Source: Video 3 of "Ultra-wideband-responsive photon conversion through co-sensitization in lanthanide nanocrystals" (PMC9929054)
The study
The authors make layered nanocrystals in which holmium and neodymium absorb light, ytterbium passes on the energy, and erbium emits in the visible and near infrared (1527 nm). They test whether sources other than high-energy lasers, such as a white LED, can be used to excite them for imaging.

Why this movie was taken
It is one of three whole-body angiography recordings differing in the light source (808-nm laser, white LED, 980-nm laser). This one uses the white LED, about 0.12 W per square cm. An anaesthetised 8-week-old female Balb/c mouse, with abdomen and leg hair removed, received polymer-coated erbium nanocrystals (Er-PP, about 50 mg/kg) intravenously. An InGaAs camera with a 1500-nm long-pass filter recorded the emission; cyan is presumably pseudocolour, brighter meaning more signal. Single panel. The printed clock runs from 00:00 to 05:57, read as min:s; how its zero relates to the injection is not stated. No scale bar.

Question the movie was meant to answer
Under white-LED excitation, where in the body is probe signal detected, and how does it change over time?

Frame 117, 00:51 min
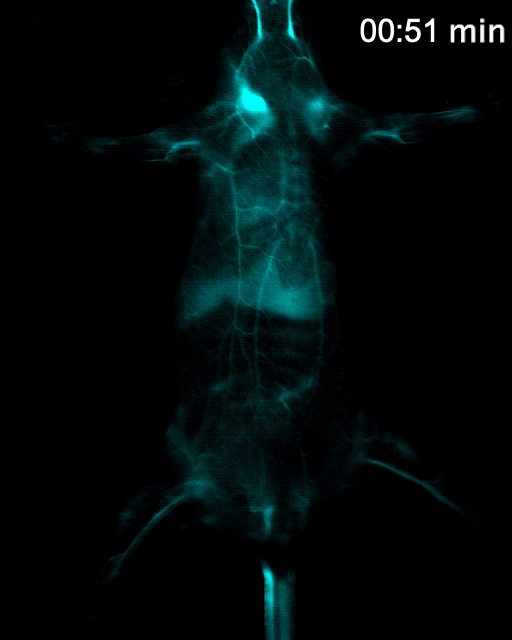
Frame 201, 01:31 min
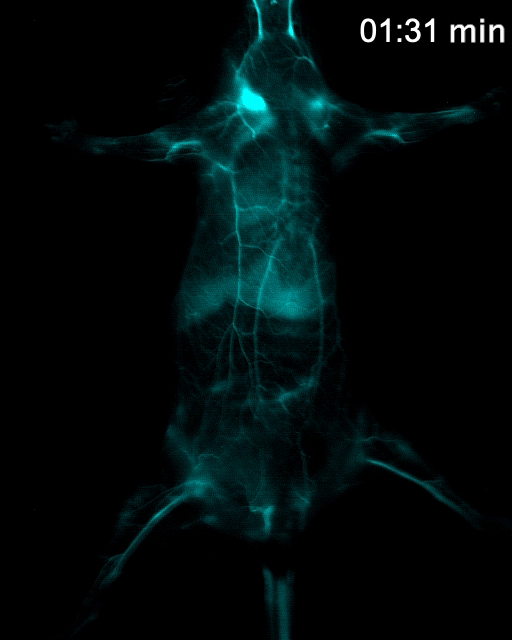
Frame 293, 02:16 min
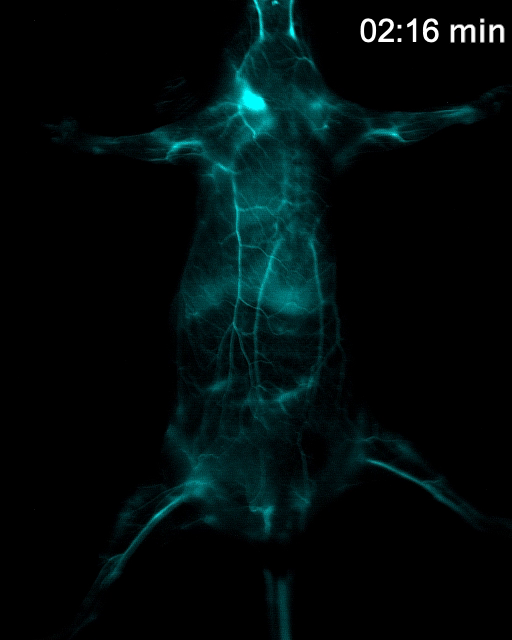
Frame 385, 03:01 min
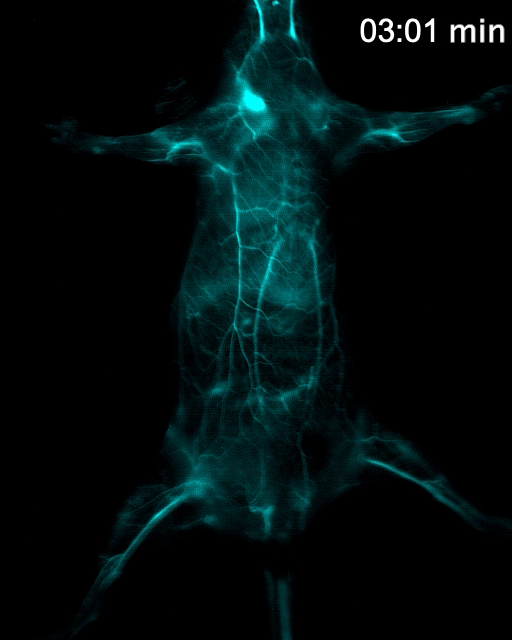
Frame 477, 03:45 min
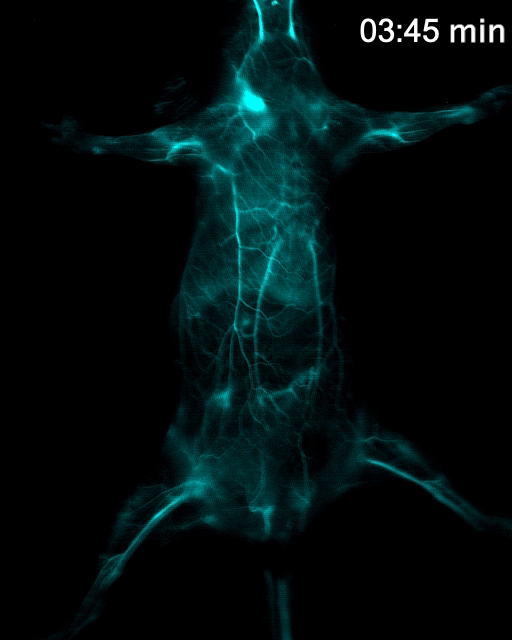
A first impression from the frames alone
Liver signal falls for minutes while superficial vessels keep brightening. Seen: the hepatic band peaks near 01:10, then fades to about half near the midline by about 04:00. Over the same period the abdominal-wall, hindlimb and forelimb vessels gain or hold. Its midline lower edge retreats headward from about 02:00. Known: Kupffer cells strip many injected nanoparticles, so net capture should make the liver hold or rise. The notes report that the two laser recordings show no such dip. Inference: the liver probably shifted beneath the body wall or lost blood volume, for example through reduced portal inflow. Local optical screening is a third option. A global loss of probe or light does not fit.

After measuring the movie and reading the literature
Liver glow fades as belly organs shift
In one of three mice filmed, the glowing liver band dimmed by up to half over three minutes and partly recovered while its lower edge slid about a millimetre headward and neighbouring gut structures moved; organ movement is the likeliest cause, but a real loss of liver blood was not excluded.

In 1 of 3 mice the liver band fades and partly returns. The left paramedian part stands near 112 display units at 01:10, reaches 56 at 04:04 and ends at 72, unsaturated. Wall and limb vessels meanwhile brighten by about 50-90%. The first reader's observation holds, but the "half" is local: the right lateral region loses a quarter and the midline an eighth, and part of the half is the margin leaving the measured box. Liver that stays in view loses a third.

No recording measured liver depth, blood volume or flow, so the cause is untested. The one depth test I could run went against a deeper liver: away from a newly visible patch, the margin does not blur as it dims. I withdraw the blur as support.

What is seen is rearrangement. From about 111-123 s the lower margin moves headward by 12 px, about 1.3 mm by the Fig. 4g bar, while the wall vessels over it move about 1 px. A vessel-bearing patch and a bright spot appear below it and fade. The pattern under the liver changes most during the fall, and the lower gut most at 190-220 s, while the wall pattern stays 0.98 correlated or better. I therefore favour organ movement under a still wall, at about even odds. Calling the newcomers stomach or gut is inference.

Several measurements pull the other way. The signal leads the margin by 10-20 s, brightness returns without the margin returning, a shifted early profile does not fit without loss of amplitude, and the minimum comes 50-60 s after the patch and spot peak. The 808-nm mouse has early gut change without a halving. These leave room for a true loss of liver blood under the stated 4% isoflurane, at about 30%, with gut moving into the space. Against that rival, lobes dim very unevenly, and limbs in the 980-nm mouse brighten while its liver holds. Bolus dilution may explain the first 5-10%; the 808-nm mouse dips 11% then.

Neither laser recording shows the halving, but each light source has one mouse, so nothing follows about LED light. The paper shows vessel profiles and stills and says nothing found about liver change. Millimetre liver motion linked to stomach state is known from human MRI (PMC6873626), and abdominal pressure can move human liver blood to the limbs (PMC2678249). What remains is one instance and a caution: a fixed liver region in planar imaging can halve without proof that probe left. Ultrasound with Doppler would separate position from blood.

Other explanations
1. Real fall in liver blood volume or inflow, with the liver shrinking headward and gut filling the space: about 30%. For: signal leads edge, core dims in place, no edge blur, limb and wall vessels brighten concurrently; 4% isoflurane throughout. Against: loss very uneven between lobes; limb vessels brighten likewise in the 980-nm mouse without a liver fall. Untested: flow or volume. The two causes may act together.
2. Bolus passage then dilution: about 12% as main cause, plausible for the first 5-10%. For: early start, 11% dip at 808 nm. Against: no edge motion or recovery expected, and vessels keep rising.
3. Optical screening by brightening wall blood or by interposed gut: about 5%. The patch lies below rather than on the band, and tissue just above the band brightens.
4. Display, lamp or camera: under 2%; neighbouring regions go opposite ways with no steps.
5. Probe lost from liver, bleached or quenched: under 2%; partial recovery and unevenness argue against it.

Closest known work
PMC6873626 (opened), nearest: breath-hold cine-MRI in 35 people; upper-abdominal organs move by median 0.9-2.9 mm, more for the right liver lobe after a meal. Same: liver displacement without breathing, tied to stomach state. Differs: human, 20 s, no probe signal.
PMC2678249 (opened): in people, raised abdominal pressure rapidly empties blood, presumably from liver, and shifts it to the extremities. Same: the blood-shift rival. Differs: human, seconds, voluntary efforts.
PMC10433681 (opened): dynamic PET/CT of nanoparticles; liver maximum at about 9 min for uncoated particles, lower with PEG. Same: early nanoparticle uptake. Differs: depth-independent method, other particles; makes a true halving of content unlikely.
PMC9929054 (source, opened): same movie, effect not described.
PMC4858227 (abstract only): isoflurane and mouse physiology.
Left as new: only this instance, a transient liver fall with edge shift in one planar NIR-II recording. Ten searches found no match but cannot rule one out.

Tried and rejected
Edge blur as evidence of a deeper liver: withdrawn, absent away from the patch. Pure rigid shift: amplitude must fall too. Gut motion as specific to the LED mouse: the 808-nm mouse shows some early, without the halving. Whole-body drift, splices and rescaling, saturation: do not explain it. Breathing change: edge jitter 0.21-0.37 px without trend; about 1 s sampling cannot resolve breathing. 'No dip in laser movies': 808 nm has a small one.

